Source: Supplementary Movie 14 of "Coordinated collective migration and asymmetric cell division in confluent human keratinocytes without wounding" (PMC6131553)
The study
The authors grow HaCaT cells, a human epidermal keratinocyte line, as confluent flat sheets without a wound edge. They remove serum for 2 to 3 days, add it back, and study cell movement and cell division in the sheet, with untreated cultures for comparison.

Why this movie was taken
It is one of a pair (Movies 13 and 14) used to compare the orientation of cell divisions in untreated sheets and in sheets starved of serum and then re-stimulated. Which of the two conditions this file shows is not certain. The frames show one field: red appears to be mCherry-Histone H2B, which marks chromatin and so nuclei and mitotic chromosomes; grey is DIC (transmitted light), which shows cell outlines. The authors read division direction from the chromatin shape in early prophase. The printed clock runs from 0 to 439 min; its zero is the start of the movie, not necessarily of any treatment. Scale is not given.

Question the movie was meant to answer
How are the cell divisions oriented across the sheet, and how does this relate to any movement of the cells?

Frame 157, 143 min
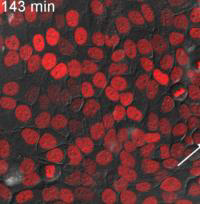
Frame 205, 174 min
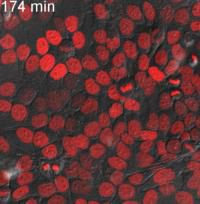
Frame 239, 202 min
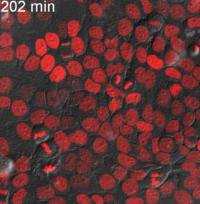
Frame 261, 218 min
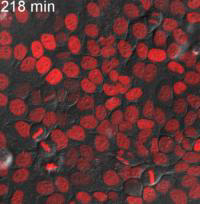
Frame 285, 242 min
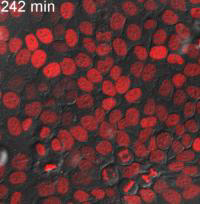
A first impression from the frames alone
Separated anaphase chromatin sets come back together into one condensed mass. Seen: two H2B bars part from about 146 min and are well apart at 158-165 min, then approach by 174, nearly touch at 180 and form one bright ragged mass by 192 min, never decondensing as other daughters do. Established: anaphase separation is normally irreversible once cohesin is cleaved, and daughters form nuclei within tens of minutes. Inference: furrow regression, a chromatin bridge, premature anaphase with persisting mitotic kinase activity, or death-driven contraction could pull them together. Failure to decondense makes simple cytokinesis failure with a binucleate exit less likely.

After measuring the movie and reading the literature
A dividing cell dies just after chromosome separation
One skin cell pulled its chromosomes apart and began to pinch in two, but then probably died, so the two chromosome clumps stayed compact and drifted together instead of becoming two new nuclei.

The arrowed lower-left cell begins a normal-looking division. A plate stands from about 117 to 142 min, two chromatin bars part at 144 min and a furrow cuts in at 147-148 min. The sets reach about 13 px apart, then from about 20 min after onset come together: 12.4 px at +20, 10 at +30, 7.9 at +40, unresolved from about 187 min. Of six divisions tracked in this sheet, this is the only one to do so for good; one normal cell dips by 2 px and recovers. Arrow-pause frames, drift and saturation do not explain it.

Two tests that the claim needs cannot be run: a death marker, and the z-stack. The file is a projection, so contact cannot be told from fusion. Summed H2B in the joined body at 210-240 min is about 65% of the two-set total, more than one set, so both sets probably lay together. It then halves by 270 min, beyond field dimming, which I cannot explain. Two touching lobes reappear from about 340 min, but may not be the original sets.

What sets this cell apart starts before the approach. Comparator daughters enlarge from about +8 to +20 min; this cell's sets stay near 25 px and then shrink. DIC contrast rises at furrowing in normal cells too, so that alone is no sign of death. Comparators calm to 9-11 by +16 min while this cell stays at 14-16, with a ragged granular body replacing the smooth outline. The remnant stays compact and fades for almost five hours. The simplest reading is death in late anaphase or telophase (about 78%), one of the first reader's own options. Cause and mode are untested.

Persisting kinase activity is the interesting rival: drug-arrested anaphase cells stay condensed and try to rebuild plates (PMC6706241). Here no plate forms. Furrow regression should leave a live binucleate cell. Mid-gap signal gives no sign of a bridge.

A screen for long-lived condensed bodies ranks this cell first in Movie 14, and 0 of the 7 pictured tracks in Movie 13 resemble it. The paper uses the cell for its prophase direction; Supplementary Fig. 5b even appears to include it, separated, in the 163 min overview, without comment. Fig. 4 and Supplementary Fig. 4 plot angles only. This is one probable mitotic death, of low interest.

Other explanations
1. Persisting or returning Cdk1 activity in a living cell (exit failure or reversal), about 9%. Test needed: cyclin B1/Cdk1 reporter; not available. For: chromatin stays condensed; MG132-arrested anaphase U2OS cells stay condensed and try to rebuild plates (PMC6706241). Against: no plate, no second separation, outline lost, signal fades, and a furrow had formed. It may still be an upstream trigger of death.
2. Furrow regression in a live cell, about 4%. For: approach after furrowing. Against: no decondensed binucleate cell appears; comparators re-expand by about +20 min.
3. Chromatin bridge, about 2%. Tested: mid-gap H2B at +6 to +27 min is -12 to 23, inside the range of three clean comparators (-15 to 28), so no bridge is detected; mid202 (up to 134) shows that interposed signal is detected, there from a neighbour. Ultrafine bridges are below resolution.
4. Projection overlap of two healthy daughters, about 1%. Against: neither decondenses and DIC is abnormal. Overlap probably contributes to the apparent single mass.
5. Display, frame-repeat or drift artefact, under 1%.
Remaining few per cent unassigned.

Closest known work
Nearest opened: PMC6706241 (passages read). Separated chromatid sets held with proteasome inhibitor or non-degradable cyclin B fail to decondense and may try to form new plates. Same: condensed sets after anaphase. Differs: drug or transgene, living cells, no collapse or fading. What is left as new is only one unperturbed HaCaT example, probably a death.
- PMC10620154 (passages opened): light exposure causes mitotic defects; its introduction says severe oxidation gives blebbing and death, but its own high-light condition gave no death. Possible cause here, untested.
- PMC3969274 (abstract in search; keyword read returned references only): anaphase irreversibility through Cdk1 dependence of the checkpoint.
- PMC3154265 (abstract only): death in mitosis of p53-defective cells after a DNA damage signal; post-anaphase stage not specified.
- PMC1853238 (abstract only): Plk1 inhibition at anaphase onset blocks elongation and cytokinesis; unlike this cell, which furrowed.
No paper on exactly this in HaCaT was found in the searches made.

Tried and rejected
- Fixed-threshold area as a decondensation measure: fails for dim comparator c383; replaced by 60%-of-peak area.
- mid202 as a clean comparator for area and mid-gap: rejected after the mid-gap test showed neighbouring signal.
- DIC brightening at 149 min as proof of death: rejected, since c388 and low228b show it.
- First persistence screen did not rank the target; discarded. The revised one does.
- Two-blob tracker after about 185 min collapses on one blob; its zero is not fusion.
- H2B sum as proof that both sets are retained: supports it to 240 min, fails after the drop by 270 min; the 138 min reading returned zero because the detector missed the plate.

